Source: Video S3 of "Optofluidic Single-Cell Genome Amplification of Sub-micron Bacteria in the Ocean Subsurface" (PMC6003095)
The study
The authors inject concentrated Sargasso Sea plankton into a microfluidic chip, choose single cells by eye under a microscope, move them with an infrared (976 nm) optical trap into reaction chambers, and amplify and sequence their genomes. The operator gave preference to sub-micron cells.

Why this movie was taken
It records the cell sorted for one amplified genome, Acd.OSU.001 (Sva0996 marine group, Acidimicrobiales), from a seawater sample taken at 250 m depth, concentrated by filtration and stored frozen before sorting. The cells are unmodified. The view is a single greyscale panel, apparently phase contrast (the microscope had phase-contrast and fluorescence optics; the mode is not stated for this movie). No fluorescent marker is mentioned. The caption places the sorted cell at the centre of the frame. Other objects in view are not identified. Frame interval and scale are not given, there is no printed clock or scale bar, and many of the 149 frames are repeats.

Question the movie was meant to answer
What does the selected cell look like, and how does it move, if at all, compared with the other objects in view?

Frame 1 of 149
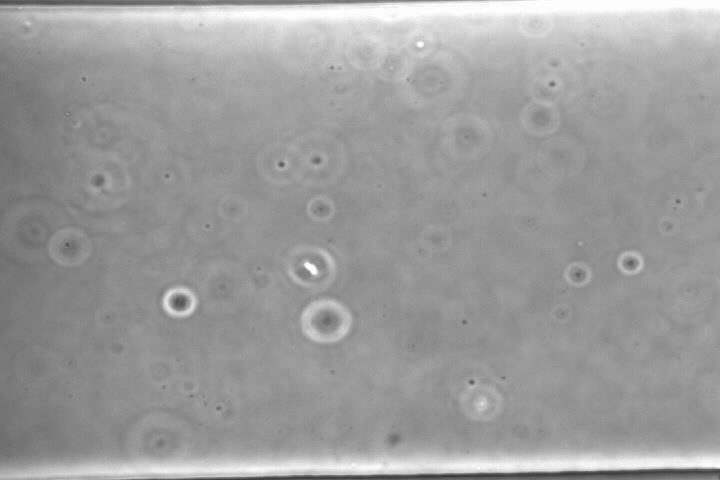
The system is a suspension of Sargasso Sea plankton from 250 m, held between the two walls of a microfluidic channel. It probably mixes bacteria and archaea with larger cells and detritus. The sorted cell belongs to the Sva0996 marine group, within the Actinobacteria; its relatives are generally thought to live on dissolved organic matter, and a small body gives such a cell more surface for uptake per unit volume. Unlabelled cells show here through their refractive index, which also lets the infrared trap hold and carry them. Once isolated, the cell supplies the single genome to be amplified.

The movie asks how this cell looks and moves. A free sub-micron body jitters by Brownian motion, flow carries neighbours together, swimming gives independent runs, and a trapped cell stays put or follows the trap. Frozen storage may have stopped any swimming.

At the start, the particles are sparse and mostly well separated, which suits picking one. Small dark specks are probably cells or fine debris near focus, whereas ringed bodies lie at other depths, so ring width does not give cell size. One elongated, very refractile particle stands out near mid-channel, but its brightness does not identify it as the target. A single frame cannot show motion or viability.

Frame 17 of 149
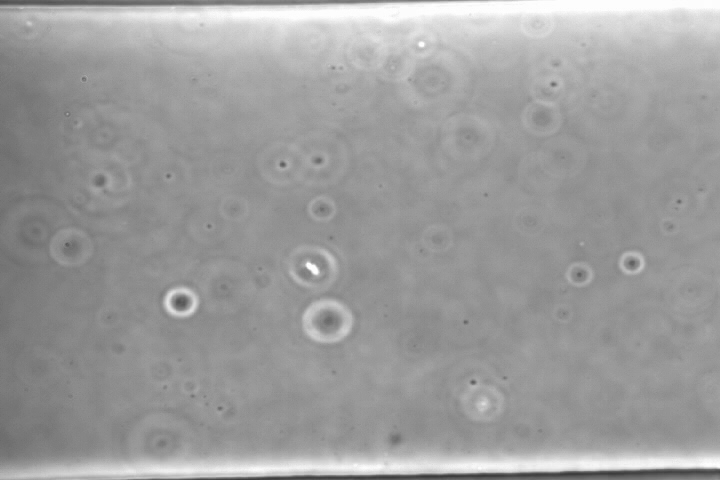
One tiny cell-sized body is jittering freely while the rest of the plankton hold still. A faint dark speck between the elongated refractile particle and the small ringed body beside it hops back and forth by about half its own width from one image to the next. Its hops change direction and leave it close to where it began, as expected of Brownian motion; a swimming cell would make a sustained run. The body must therefore be free in the water, and it lies near the centre of the view, so it is probably the sorted cell.

No other trackable body moves on its own. The paired dark specks nearby are steady to within about a twentieth of those hops. They are as small as many cells, so surface attachment is a likelier reason for their stillness than size. The larger ringed bodies and the refractile particle may also be settled or stuck.

Late in the interval, all the bodies, including the jittering one, make a very small shared step along the channel and keep their spacing, probably because the chip moved. Two sharp specks toward one wall do not take part and are probably dirt in the optics.

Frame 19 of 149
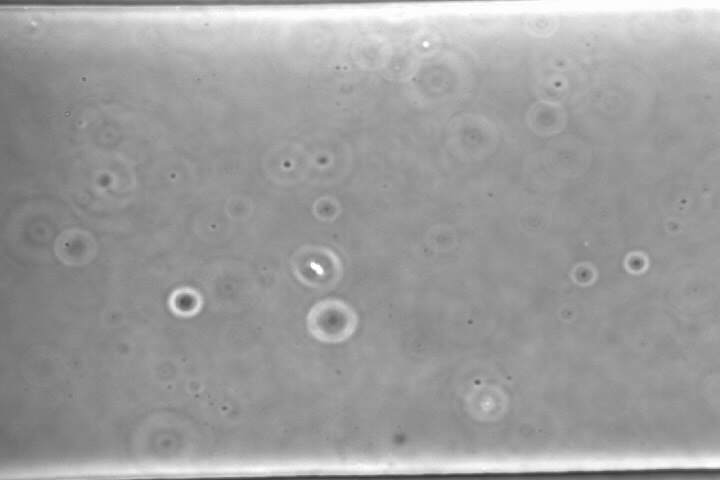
The suspended cell keeps jittering as the chip carries it along. All the bodies, from beside both walls to mid-channel, shift by the same distance along the channel and keep their spacing. Pressure-driven flow would shear suspended bodies and leave attached ones behind, so the chip probably moved with the stage.

Once this shared step is removed, the faint speck between the refractile particle and the small ringed body has still moved, by about a third of its width and partly across the channel, and it has dimmed slightly. The dimming is probably a small excursion in depth, as Brownian motion would give a free sub-micron cell. The paired specks and the refractile particle show no displacement or rotation of their own.

The step also tests for trapping. A cell held in a trap fixed to the optics would stay put while its neighbours moved past; the jittering cell instead travels with the chip, so it is not yet held. The few specks that do stay put lie well away and are probably optical dirt.

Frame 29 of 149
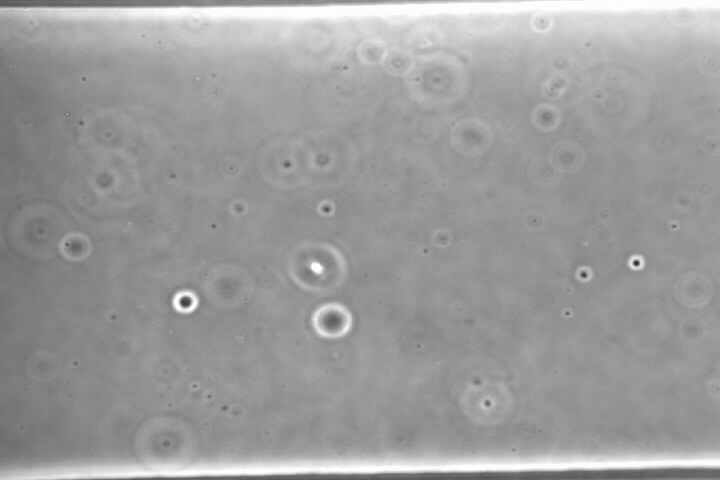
The jittering cell goes on wandering while the focal plane moves off its layer. Between the refractile particle and the small ringed body, it shifts by about one body width relative to its still neighbours, changing direction from image to image, and it fades but remains detectable. No sustained run appears, so Brownian motion still explains it better than swimming.

The focus change comes in the second half. Widely spaced bodies sharpen together, their rings shrinking around small dark cores, while others fade or spread, all with almost no sideways movement. Cells swimming or diffusing independently would not change depth in such concert, so the operator has probably refocused. The cell's fading is partly due to this sweep and does not mean that it has left.

The sweep also shows how misleading ring width can be. Two neighbouring ringed bodies far along the channel reduce to compact dark dots, and a fainter one beside them becomes a sharp speck. The refractile particle looks rounder inside a wider ring, which fits defocus better than rotation. The optical dirt stays equally sharp. The trap is moving nothing.

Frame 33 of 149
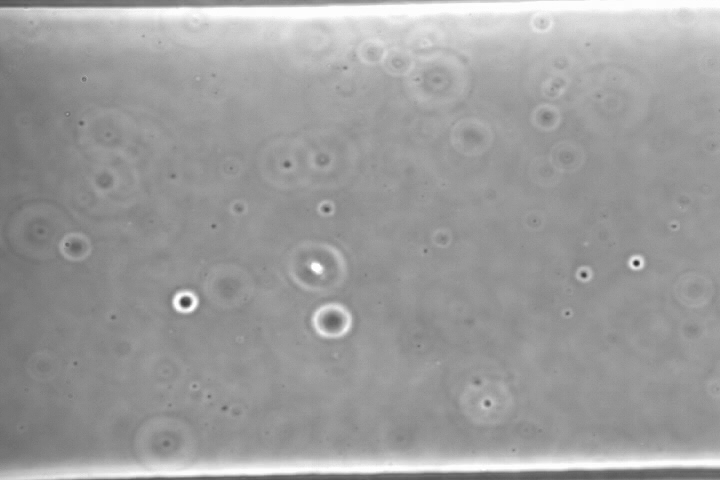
With chip and focus both still, the one mobile cell goes on jittering. Now faint, because the focal plane has left its layer, it hops by roughly half its width relative to its neighbours and ends slightly nearer the refractile particle. This is the largest fluctuation among the suspended bodies, and since nothing else moves it cannot be vibration or a moving chip. It fits Brownian motion of a small free body.

The ringed bodies keep their spacing and ring widths, and the compact dark dots far along the channel and the refractile particle hold their positions. These dots look nearly as small as the jittering cell, so size alone is unlikely to explain their stillness; they are probably stuck to a channel surface. No body swims or is carried by the trap.

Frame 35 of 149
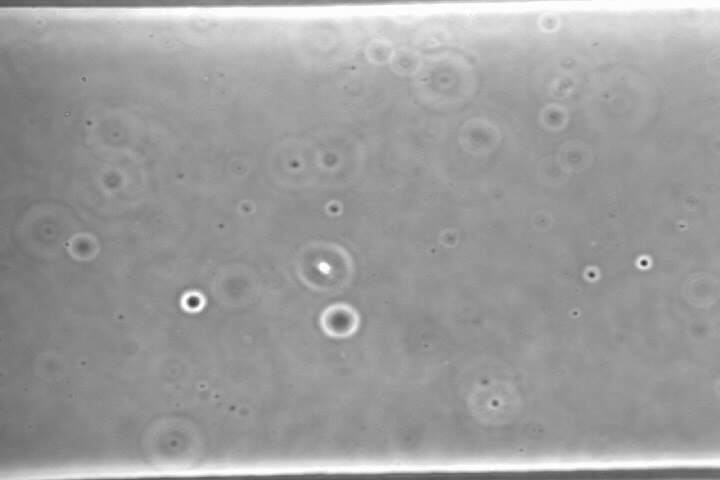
The chip carries the plankton along passively, and the small mobile cell travels with it. Bodies from beside both walls to mid-channel shift by the same distance and keep their spacing. Flow would leave those near the walls, and any stuck to a surface, behind, so the stage has probably moved again. The small dark specks among the ringed bodies make the same step and therefore lie in the sample.

The cell between the refractile particle and the small ringed body is now very faint. It appears to lag the shared step by about half its width, the same size as its earlier hops, so its Brownian jitter probably continues, although this is near the limit of detection. It has not stayed behind at its old place, so no fixed trap holds it.

One speck that had overlapped a ringed body far from the centre stays put as that body moves past. It probably joins the two known specks as optical dirt.

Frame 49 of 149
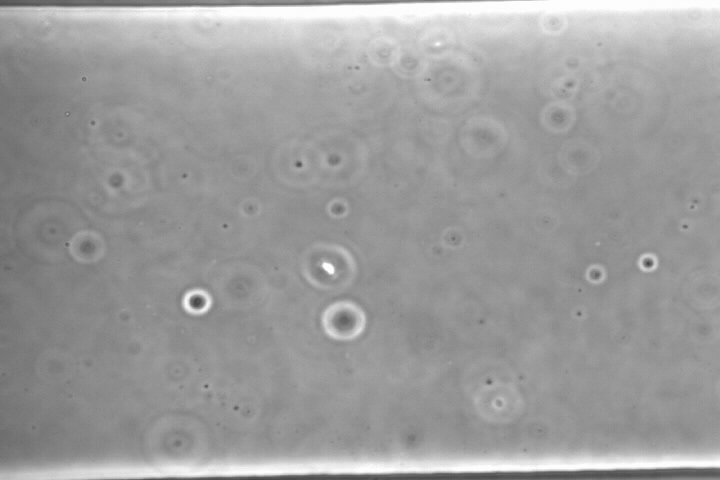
The mobile cell nearly drops out of sight and then returns as the focal plane comes back toward its layer. It is barely detectable early on, then reappears as a faint dark speck between the refractile particle and the small ringed body, within about a body width of its last clear place. It still shifts slightly between images while its neighbours do not. Its loss and return are probably effects of depth, because other bodies change at the same time.

Early in the interval all the bodies take one small shared step along the channel, consistent with another movement of the chip. Together, the shared steps have brought the cell closer to the centre of the view, as an operator following it might intend. After a pause, the compact dots far along the channel widen into rings, several faint specks fade and others sharpen, so the focal plane has reversed.

The refractile particle looks elongated again at the same angle as before, which supports defocus, not rotation, as the cause of its rounder look. The third stationary speck stays put and sharp, as optical dirt would. No cell swims or is carried by the trap.

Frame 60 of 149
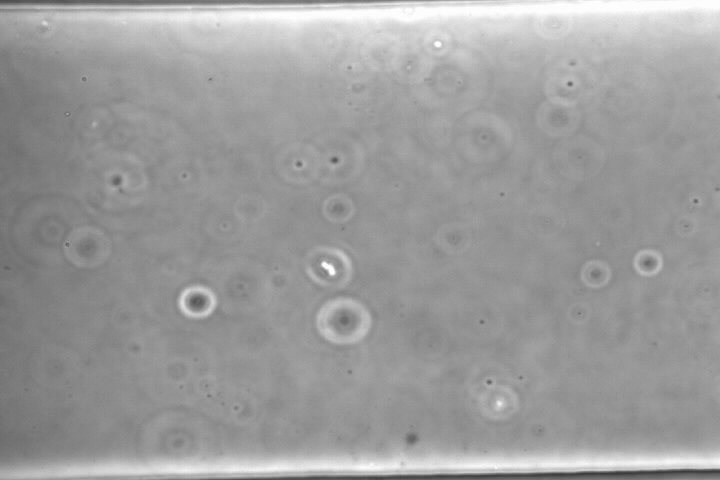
The mobile cell comes back into focus and wanders toward the small ringed body beside it. As the focal plane keeps moving the same way, the faint speck turns into a clear dark dot. It shifts by a little over one body width relative to its neighbours, in small hops that do not line up into a run. This is again what a free sub-micron cell would do by Brownian motion.

The other bodies keep their sideways positions while their focus changes. The compact dots far along the channel and the strongly ringed bodies near mid-channel widen together, while a dark body near one wall and a bright one near the other sharpen. The operator is probably bringing the cell's layer back into focus.

The refractile particle now resolves into two joined lobes along its original axis. It could be a dividing cell, two attached cells or irregular detritus; no division is seen. One dark speck near the optical dirt turns bright as focus passes, so dark and bright specks need not be different kinds of cell.

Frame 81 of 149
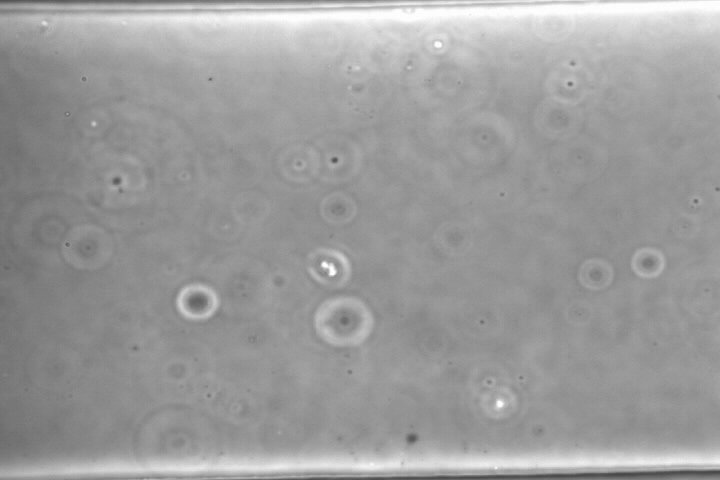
The mobile cell makes its largest excursion so far, ending about three to four body widths from where it began, along the channel and toward the refractile particle. It is a clear dark dot at first, fades almost to nothing in the middle, and is sharp again at the end. Its neighbours do not shift sideways, so the movement is its own. While it is unseen its identity is inferred: no other mobile body is nearby. The path is irregular, so diffusion remains the simplest reading, perhaps helped by a slow current that attached neighbours would not reveal.

Its fading follows the focal plane. The two ringed bodies flanking the refractile particle widen until about midway, stay steady, then narrow at the end. The operator probably overshot the cell's layer and came back to it. Of the paired dark specks, one loses its dark core and the other stays compact, so these two probably lie at different depths.

The refractile particle breaks into about three bright spots. That weakens the dividing-cell reading, although interference could also split its image. No body is held by the trap.

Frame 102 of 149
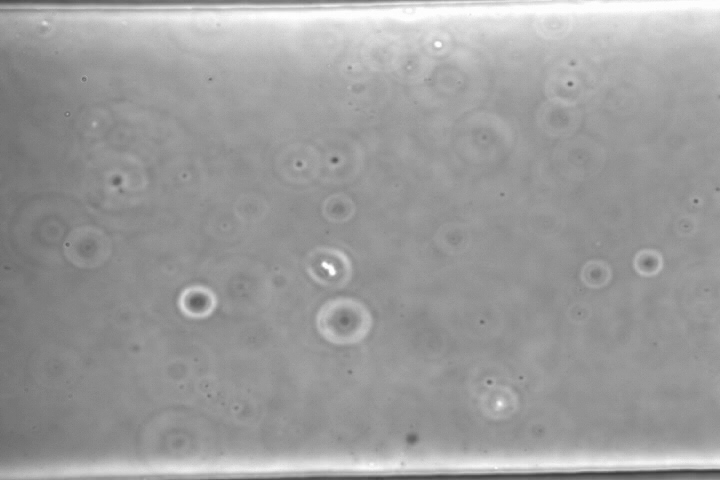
The cell jitters in place for most of this interval, and it is the only trackable body that does. Focus backs up slightly at the start and then stays fixed, so the comparison is clean. The small dark speck hops to and fro by about half its width between images, while the paired specks near it, the ringed bodies and the refractile particle stay where they are. Successive hops do not persist in one direction, which fits Brownian motion and not swimming. Its average position creeps along the channel and away from the refractile particle by about one body width, which could be chance or a very slow current.

The cell appears as a compact dot, a little narrower than the paired specks and with less than half their contrast. That suits a small cell, but its image is close to the optical blur limit, so its true size and shape cannot be read from it.

Early on, the fainter of the paired specks regains its dark core, and the refractile particle's bright spots merge into one bent body. The three-spot view was therefore at least partly a focus effect. The trap is moving no body.

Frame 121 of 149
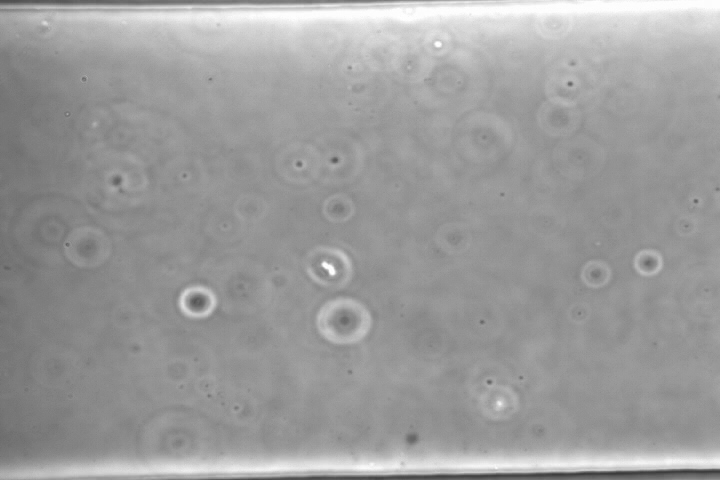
The mobile cell drifts partly out of focus on its own while it goes on jittering sideways. Some of its fading accompanies a small focus excursion: the ringed bodies around the refractile particle widen about midway and narrow again, and the fainter of the paired specks loses and then regains its dark core. That speck recovers by the end but the cell does not; it is at its faintest just as the focal plane is back. Its own depth has therefore probably changed. Brownian motion carries a free body up and down as well as sideways, while a body stuck to a surface stays in one plane.

Sideways, the cell ends within about half a body width of where it began, after small hops in both directions. Its neighbours do not move.

The refractile particle's two lobes separate and merge with the focus excursion, so they do not show division. No cell swims, and the trap holds or moves none.

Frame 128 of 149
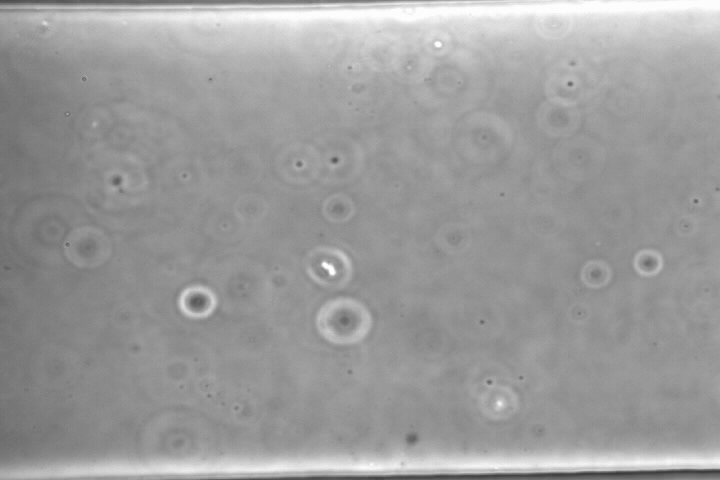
With the focal plane and the chip both still, the small mobile cell moves by itself. It shifts along the channel by a little more than its own width and becomes darker again. Since no neighbour changes, the darkening means that the cell is drifting back toward the focal plane. Movement sideways and in depth together is what Brownian motion gives a free body, and the few hops seen here are no longer than before, so there is no sign of swimming.

Everything else is unchanged. The ringed bodies keep their widths, both paired specks keep their dark cores, and the refractile particle stays a single bent body, which agrees with its lobes being a focus effect. These bodies give no measurable displacement over the same images, so too little elapsed time cannot be the only reason for their stillness; most are probably attached to a surface or much larger.

The lack of swimming does not show whether the living cell could swim, because freezing may have stopped it. The trap is not yet holding it.

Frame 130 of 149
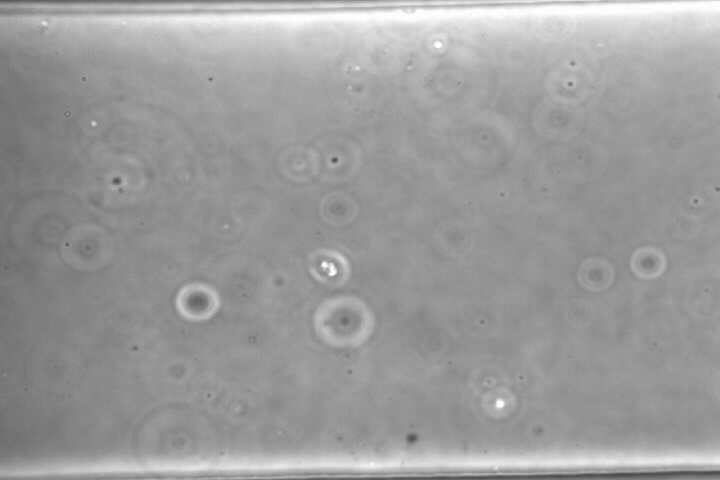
The focal plane shifts, and the mobile cell stays sharp while many of its neighbours blur. In two frames the rings around the refractile particle widen and several small bodies, including the fainter of the paired specks, lose their dark cores together. The cell remains a distinct dark dot and moves by somewhat less than one body width. When the focus was nearly this far out earlier, the cell had almost vanished, so it has probably moved in depth since then, and the operator is probably refocusing to follow it.

The other changes come from focus. A small group near one wall sharpens or turns bright and so probably lies at another depth, and the refractile particle's lobes separate once more without showing division. The darker of the paired specks stays compact while its partner blurs; it has moved with the chip before, so it is a body in the sample at a different depth.

No cell swims, and the trap is carrying none.

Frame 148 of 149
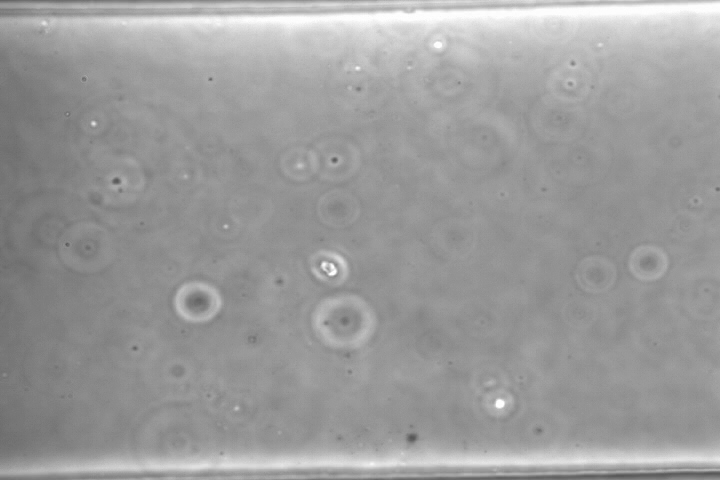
The movie ends with one small cell still jittering among neighbours that hold their places. After a last brief focus change, chip and focal plane are steady. The dark speck near the refractile particle hops in different directions and ends about one and a half body widths closer to that particle. Its contrast rises and falls between images, as expected if it also wanders in depth. No run, turn or trap-driven move appears, so the motion is Brownian as far as the images show.

The early focus change widens the rings around the refractile particle's neighbours, and several dark specks fade. The fainter of the paired specks gains a bright core without moving, as a small attached body passing through focus would. A dark speck sharpens inside the rim of the large ringed body and is probably a separate particle at another depth.

The refractile particle's lobes become an angular cluster of bright spots and then stay fixed once focus does, so nothing suggests division.

The jittering body, free in the water and near the centre, is the best candidate for the sorted cell. Frozen storage leaves open whether it could swim when alive.

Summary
The system is frozen-stored Sargasso Sea plankton from 250 m, held in a microfluidic channel so that one unmodified cell can be trapped, isolated and sequenced. One tiny dark body near the centre, between the elongated refractile particle and a small ringed body, jitters throughout: it hops about half its own width between images and wanders about six widths along the channel by the end. No other trackable body moves on its own. Between frames 17 and 38 bodies from wall to wall took shared steps of equal size, so the chip probably moved, bringing the jittering cell nearer the centre. The focal plane moved one way in frames 24–29, back in frames 43–72, slightly in again by frame 83, briefly out and back in frames 108–121, then out in frames 128–132. The operator was probably keeping the cell in focus. Other bodies gained and lost dark cores, and the refractile particle seemed to form lobes, as focus changed. No swimming, division or trapping was seen. Real times are unknown.

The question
The sorted cell is most probably the jittering dark speck. It is the only independently moving body and lies near the centre; in companion movies of the same study the captions say that sorted cells can be recognised by Brownian motion at the centre. It appears as a compact, faint dot, slightly narrower than the paired specks nearby and with less than half their contrast. This suits a sub-micron cell, but optical blur and the missing scale prevent a true size or shape.

It moves by irregular hops, sideways and probably in depth, with no persistence from one hop to the next. That is Brownian motion and not swimming. The other bodies stay fixed to each other, some twenty times more steadily, so most are probably attached to a surface; the largest may just be too big to jitter visibly. Deep-ocean relatives in the same order lack genes for flagella (PMC10205998), which fits, but freezing means this movie cannot settle the living cell's motility.

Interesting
1. Only one body among dozens is visibly free. If operators recognise candidates by their jitter, cells stuck to the channel or to particles would rarely be sequenced, which could bias the genomes obtained. This is a hypothesis; comparing the sorted genomes with the bulk community would test it.

2. Between frames 60 and 132 the cell creeps along the channel by about six of its widths. One trajectory cannot separate chance from a very slow current, because attached neighbours would not show flow. Free beads of known size, with a clock, would separate these and give the cell's diffusion rate and so its effective size.

3. The cell fades at one focal setting around frames 74–78 but stays sharp at a similar one in frame 130, and it fades by frame 121 while a neighbour does not. It probably diffuses in depth, so a sub-micron target can be lost simply by leaving the focal layer. Repeated focus series would test this.

4. The refractile particle looks like one body, two lobes or a cluster, depending on focus. It could be a cell with dense inclusions, a small aggregate or mineral detritus; I have low confidence in any of these. DNA stain or Raman spectroscopy could decide.

